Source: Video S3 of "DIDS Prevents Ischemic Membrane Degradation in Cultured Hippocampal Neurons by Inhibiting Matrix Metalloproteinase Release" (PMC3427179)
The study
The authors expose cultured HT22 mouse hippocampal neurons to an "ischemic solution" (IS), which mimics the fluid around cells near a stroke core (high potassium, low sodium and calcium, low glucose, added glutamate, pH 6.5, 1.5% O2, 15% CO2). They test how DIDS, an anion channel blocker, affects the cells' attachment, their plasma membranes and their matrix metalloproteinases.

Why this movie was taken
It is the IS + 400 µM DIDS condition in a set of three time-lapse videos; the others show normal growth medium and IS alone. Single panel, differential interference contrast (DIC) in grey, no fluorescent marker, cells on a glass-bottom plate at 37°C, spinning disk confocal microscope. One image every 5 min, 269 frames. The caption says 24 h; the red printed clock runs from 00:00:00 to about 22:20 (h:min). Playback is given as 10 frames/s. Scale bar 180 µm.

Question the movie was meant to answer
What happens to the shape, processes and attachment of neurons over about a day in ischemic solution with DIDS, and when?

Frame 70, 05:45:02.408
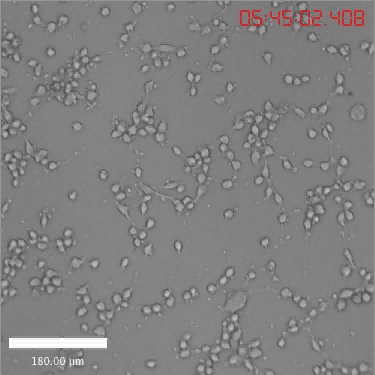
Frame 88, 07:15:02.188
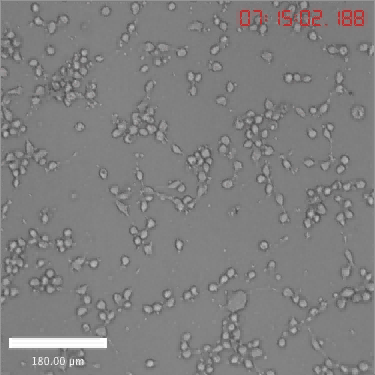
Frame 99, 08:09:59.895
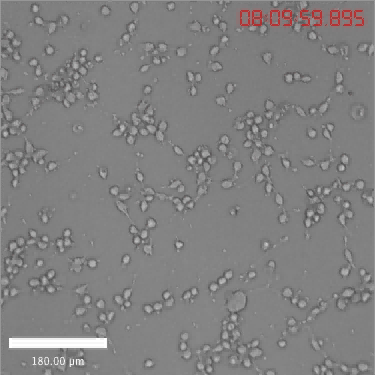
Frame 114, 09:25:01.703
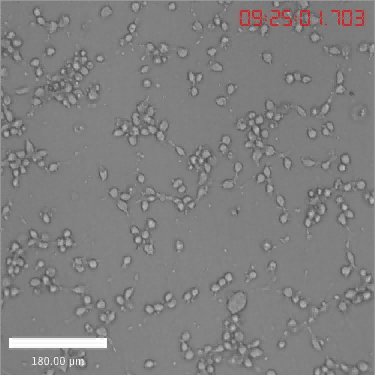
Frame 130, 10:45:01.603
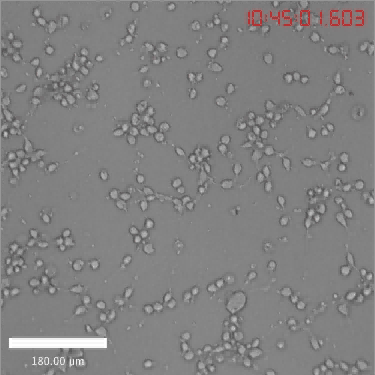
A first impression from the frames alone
A cratered, notched cell regains a smooth almond outline and lasts to the end. Seen: this cell shows a dark interior pit from about 05:05, is notched or cup-shaped around 07:00-09:30, is nearly solid by about 10:45, and is a smooth almond with full relief from 12:45 to 22:20. Other granular or ring-like cells in this movie end as residue. Inference: a large vacuole or membrane invagination may have formed and been resolved or expelled, implying late volume control or membrane repair; a cup shape around debris is another possibility. The notes do not describe it.

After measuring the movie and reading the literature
Stressed neuron loses a large pit and persists
One rounded nerve-like cell, kept in stroke-like fluid with the drug DIDS, formed a dark pit about 6 micrometres wide that looked first enclosed, then like an open notch, and then vanished, and the cell kept its outline until the end of the film.

What cannot be tested comes first. No dye or focus stack exists for this cell, so fluid content, opening to the outside, resealing and viability remain unknown. The case is one cell, of 88 long tracks in one movie.

Most cells here round up within two hours of ischemic solution plus DIDS, as the paper says, and some later collapse into granular rings. One isolated cell does something else. It rounds like the others, and at about five hours a small dark spot appears inside it. The spot grows into a pit 5-7 µm wide in a cell about 20 µm across. It looks enclosed from about 06:05 to 08:30, looks like a notch at the upper end from about 09:05, and has nearly gone by 10:45. The cell ends as an elongated almond that lasts to 22:20.

The observation stands. The pit takes 6% of the cell core before, 38% at its peak and 4% afterwards. It is the same cell throughout: the largest step is about 2 px. Drift is small, no frames repeat, and three isolated reference cells show no matching change; a fourth rises, with mixed tracking. One part of the first reading is too strong: the cell ends dimmer than it began, 34 against 44 grey levels, so full relief is not regained.

The interpretation is partly supported. A vacuole that reached the margin and opened fits the order of events, and I give it about 45%. A plain change of shape, two lobes making a saddle that closes as the cell elongates, gets about 38%. What separates them is a ridge of 1-4 grey levels, no brighter than background, which is lost before the notch shrinks. That is thin evidence. Repair and volume control are untested. A smooth outline may also be a preserved shell: DIDS-treated hippocampal cells keep dye out while carrying apoptotic markers and about 9% of control ATP.

No clear second case was found in this movie or the two companions, a weak negative because few cells in the companions can be tracked for long.

The passages of the source paper that I read do not mention the event; Fig. 1 shows a two-hour still and an electron micrograph with a much smaller vacuole. The nearest paper opened shows giant vacuoles fusing with the surface in pancreatic cells. DIDS is cited as promoting vacuoles in kidney cells, and vacuolization can be transient. What is left as new is a single unlabelled example, ordinary in kind, in need of a fluid-phase dye.

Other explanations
1. Shape change without a vacuole (about 38%): two lobes or a folded margin made a saddle that closed as the cell re-elongated. For: U shape in frames 104-118, a tail at the lower end in frames 114-121, other isolated cells turn spindle-shaped late. Against: slow growth of an interior spot and the early thin ridge.
2. Cup around debris or a bleb lying on the cell (about 12%). For: specks lie beside the cell. Against: no particle is seen entering or leaving at 5 min intervals.
3. Focus, compression or drift (under 3%): three references do not follow it, drift is small, over 50 frames long.
4. Replacement by another cell (under 1%): continuous track.
5. A stage of death as the sole account (2-3%): 77,127 (near frame 94) and 178,245 (near 115) turn suddenly to granular rings and do not return.

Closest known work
Nearest opened: PMC6023832 (passages): giant endocytic vacuoles in pancreatic acinar cells can fuse with the plasma membrane and empty. Same: the suggested sequence. Differs: cell type, secretory stimulus, dye evidence.
PMC3618322 (passages): same group, hippocampal line, DIDS 40 or 400 µM; apoptotic markers, swollen mitochondria, ATP at 9% with 400 µM yet no PI uptake; cites Araki 2006 (not opened) for DIDS enhancing vacuoles in serum-starved kidney cells. Same: drug, cell type. Differs: no single-cell reversal in the passages read.
PMC9203271 (passages): macropinosome shrinkage needs the ASOR chloride channel; no DIDS test in passages read.
PMC4329815 (passages): review; macropinosomes can recycle, blocked ones swell and kill.
PMC11581322 (abstract opening only): transient vacuolization after polyomavirus entry.
Left as new: one unlabelled example of a pit coming and going in this cell line under IS+DIDS.

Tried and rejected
First guess at the cell (lower-left field, around 78,265 and 93,265) did not follow the described course. First tracker jumped to neighbours; its numbers were discarded. A second run stopped with an error on a reference cell. Cup-depth score gave the same value for pitted and solid cells. Filled-hole area missed the visible pit. The wall value 'top max' was withdrawn because its box takes in the side lobes; the midline profile replaces it. Candidate repeats at 254,274, 105,11, 212,68, 231,212, 266,245 and several S2 tracks were viewed and rejected as clear repeats.

